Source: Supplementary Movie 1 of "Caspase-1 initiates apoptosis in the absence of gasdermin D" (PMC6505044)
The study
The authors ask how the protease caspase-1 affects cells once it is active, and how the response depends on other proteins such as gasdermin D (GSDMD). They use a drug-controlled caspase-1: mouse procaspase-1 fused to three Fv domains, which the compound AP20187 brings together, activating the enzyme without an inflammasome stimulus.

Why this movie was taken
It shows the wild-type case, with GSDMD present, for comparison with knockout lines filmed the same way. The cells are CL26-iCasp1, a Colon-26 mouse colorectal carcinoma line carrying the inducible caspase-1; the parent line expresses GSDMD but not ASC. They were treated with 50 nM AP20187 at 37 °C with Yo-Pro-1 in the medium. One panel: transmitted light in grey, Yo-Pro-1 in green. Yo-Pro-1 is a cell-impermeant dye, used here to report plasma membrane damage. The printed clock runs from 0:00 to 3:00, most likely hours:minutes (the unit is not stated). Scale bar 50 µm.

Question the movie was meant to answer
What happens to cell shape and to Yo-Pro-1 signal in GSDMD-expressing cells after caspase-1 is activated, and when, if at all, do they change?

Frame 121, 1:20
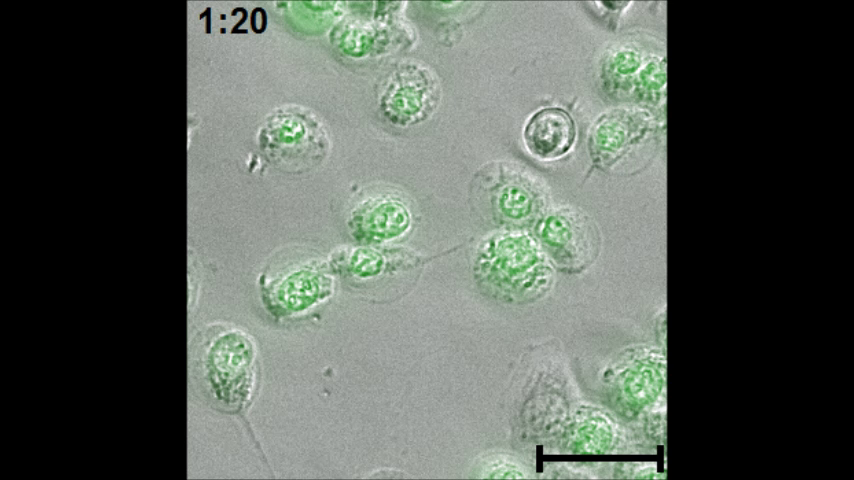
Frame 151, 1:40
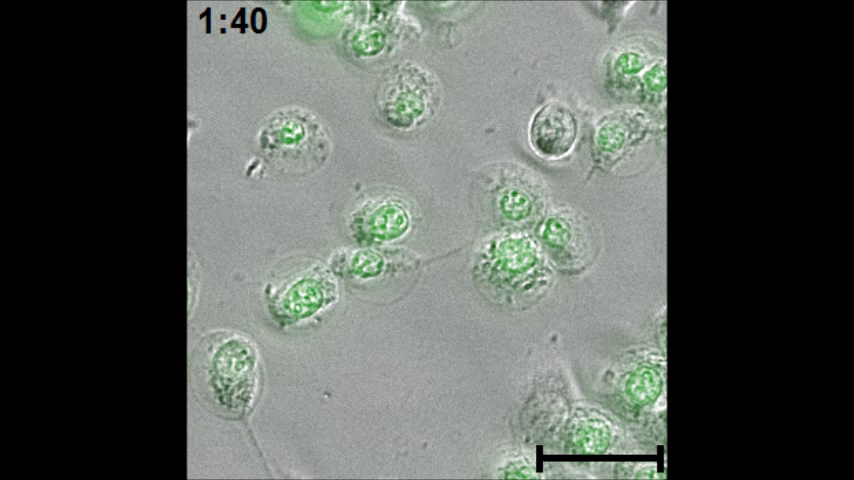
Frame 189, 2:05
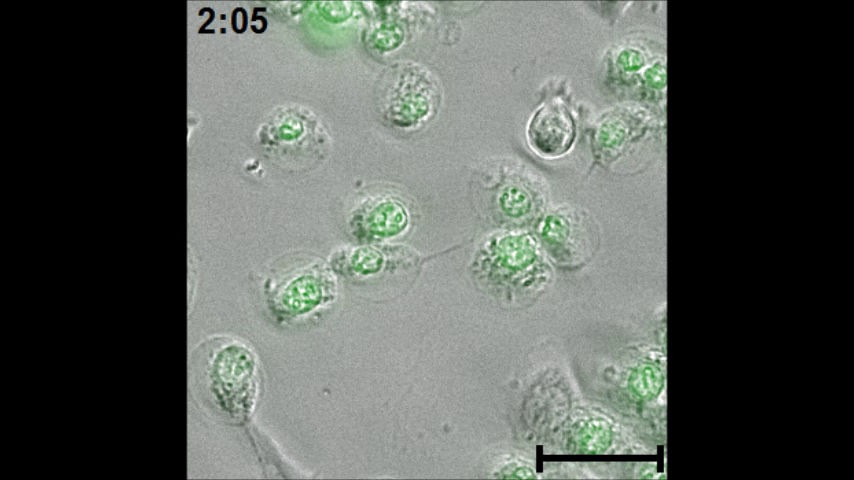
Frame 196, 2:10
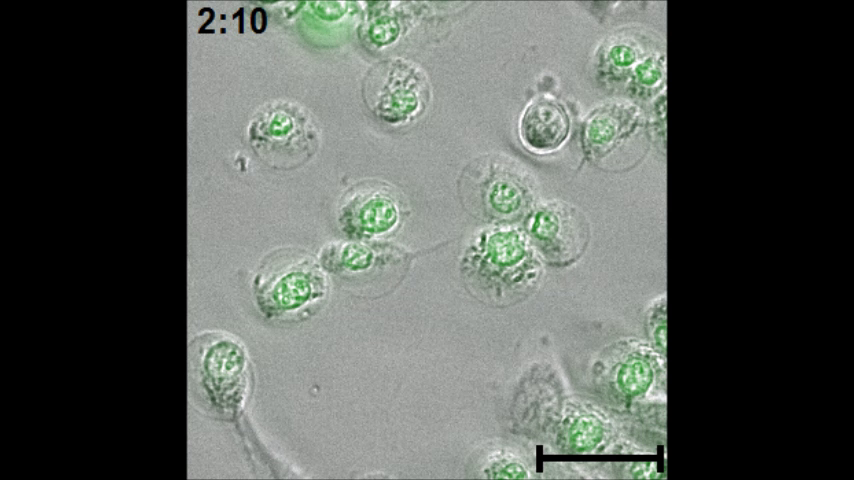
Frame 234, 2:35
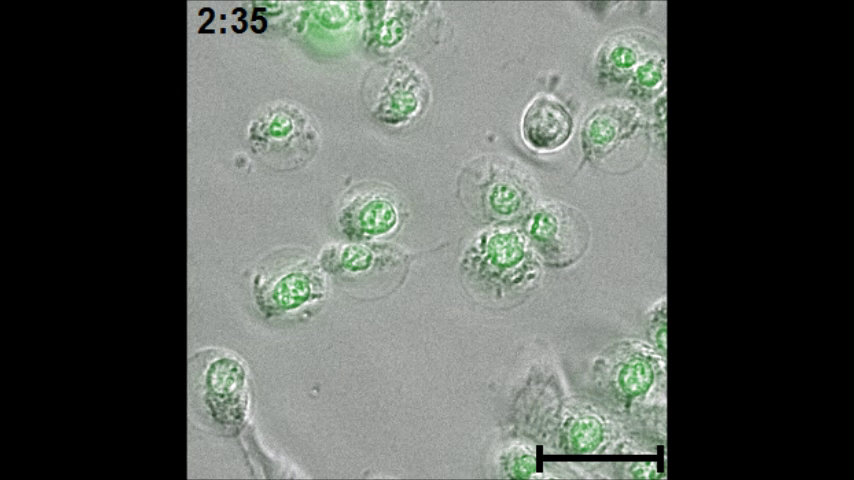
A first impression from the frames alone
Dye-excluding cell widens a pale rim, then shrinks in a step and builds protrusions on one side. Seen: this cell rounds and loses its fibres like its neighbours. It carries a pale rim from about 0:35, then becomes clearly narrower between 1:10 and 1:15, by roughly a tenth to a seventh of its diameter on the contact sheet. It stays small, refractile and free of Yo-Pro-1. The rim fades at the same time, and from about 1:20 reshaping projections stay on its upper side, where its last fibres had been at 0:20. Inference: swelling followed by shrinkage is what a cell would do if it carried few pores, closed or shed them, and then pumped ions and water back out. A fixed protrusive side suggests retained polarity. Slow non-lytic death with shrinkage, or a change in focus or attachment, could look similar.

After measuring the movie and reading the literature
One unstained cell slowly narrows, then partly re-widens
After caspase-1 is switched on, one cell among dying, dye-filled neighbours stays unstained for three hours, rounds up, narrows over about an hour, widens slightly again and keeps small moving projections on its upper side; unstained cells with one-sided projections also occur without gasdermin D, so that look is no sign of pore repair.

Two limits first. The sequence rests on one cell, of roughly 16 fully in view. And a test of the simplest explanation went against it: neither of two gasdermin D-knockout cells measured by one method narrowed. One stayed at 55-58 px; the other grew from 63-68 to 77-79 px as it rounded.

Caspase-1 makes nearly the whole field round, balloon and stain, mostly within 20 minutes. One fringed cell above the trio does not. Its green signal stays at 2-10 grey levels, against 31-43 in a neighbour that stained late.

Its change of width is real but less dramatic than described. The file holds 37 images, 5 minutes apart. Outer diameter falls from 66.8 px at 35 min to 62.0 at 70, 58.4 at 75 and 54.6 at 115, then returns to 57-59 px from 130 min. The 70-75 min drop is 5-6%, about half the first reader's figure, and a second segmentation hardly shows it as a step. The cell does not simply stay small. The margin turns from soft to sharp while neighbours' sharpness is constant, so the field was not refocused; this cell's height may have changed. Projections are clear from 75-80 min, on the upper and upper-right side where fibres last stood.

Pore repair is not supported. No dye pulse, volume or calcium is recorded. Width is not volume: a dome 65.7 px wide and 38 px tall equals a 54.6 px sphere (inference, height not imaged). A smooth, dye-free knockout cell keeps one-sided processes for 115 minutes, then blebs and later stains. A double-knockout cell retracts, fringed, and stays dye-free to 3:00. So the one-sided, unstained look does not need gasdermin D. These cells match the state, not the narrowing, which could still depend on gasdermin D; one cell against two cannot tell. The knockout cell also warns that hours without dye need not mean survival.

The paper describes Movie 1 as necrotic death and does not discuss this cell in the passages read. It plots the population: 60 minutes after activation 40-49% of wild-type cells are annexin-negative and dye-negative, and about 15% annexin-positive and dye-negative. Its stills of the knockout lines also contain unstained rounded cells. Reversible pores and a shift to apoptosis at low gasdermin D are in print. What is left as new is one cell's shape history.

The best reading, held at about 50%, is a low responder that retracted and rounded; slow non-lytic death is next. Longer filming with height, calcium and caspase readouts would decide.

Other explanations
1. Slow non-lytic death or pre-apoptotic shrinkage in a WT cell with little active GSDMD (about 25%; may overlap with the best reading). For: the KO cell in this state later blebbed; WT cultures contain Annexin V+ PI- cells; true shrinkage needs no height change. Against: no blebbing by 3:00, a 5-8% width regain, active projections, almost no cleaved caspase-3 in WT bulk.
2. Few pores, swelling, pore removal and volume recovery - the first reader's idea (about 8%). For: pale margin at 35-70 min recalls ballooned neighbours; narrowing follows and neither measured KO cell narrows, so the narrowing could depend on GSDMD (1 WT cell against 2 KO cells, too few to tell). Against: no dye pulse, no volume or calcium readout, one-sided processes arise without GSDMD. Brief or few pores could be missed at this display setting.
3. Focus: field-wide refocus rejected; lift-off of this cell alone is open.
4. Mitotic rounding (about 4%). For: round, refractile, dye-free. Against: nucleolus-like spots at 20-40 min, no plate, no division.
5. Encoding or splice artefact: rejected; the change spans many distinct images.
The remainder (about 13%) is unassigned.

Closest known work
Nearest opened: PMC6505044 (source): same cells; plots PI-negative WT fractions after activation. Left as new: only the 3 h shape history of one such cell.
PMC12501301 (opened in part): GSDMD pores are reversible and integrity is restored if the stimulus is washed out within 1 h, ALIX-dependent; states that not every cell in a seemingly homogeneous population dies. Differs: nigericin in THP-1/HCT-116, flow cytometry and confocal; search for volume, shrink and time-lapse gave no hit.
PMC8748731 (opened, searched): pores open and close over tens of seconds; some cells survive. Differs: no shape-recovery passage found; here no pore signal exists.
PMC9343085 (opened, searched): lowering caspase-1 or GSDMD switches pyroptosis to apoptosis, with both at low GSDMD. Differs: knockdown RAW-asc cells, static images.
PMC9592600 (abstract only): ESCRT-III repair reduces gasdermin-induced tumour pyroptosis.

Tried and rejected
Two contour trackers slipped to inner features at several times; only contours stable to jittered centres were kept, with a second segmentation as a check. Cross-correlation drift is only approximate because cells change shape. A second unstained WT cell at the top edge blebs from 0:00, becomes smooth and refractile with a process on its lower side from about 65 min, and leaves the frame, so it is not counted. The gradient-mask width of the WT cell includes halo and late projections, so its absolute values are too large. A second KO cell was measured to see if rounding alone narrows cells; it did not, and the best reading was lowered from about 65% to 50%.

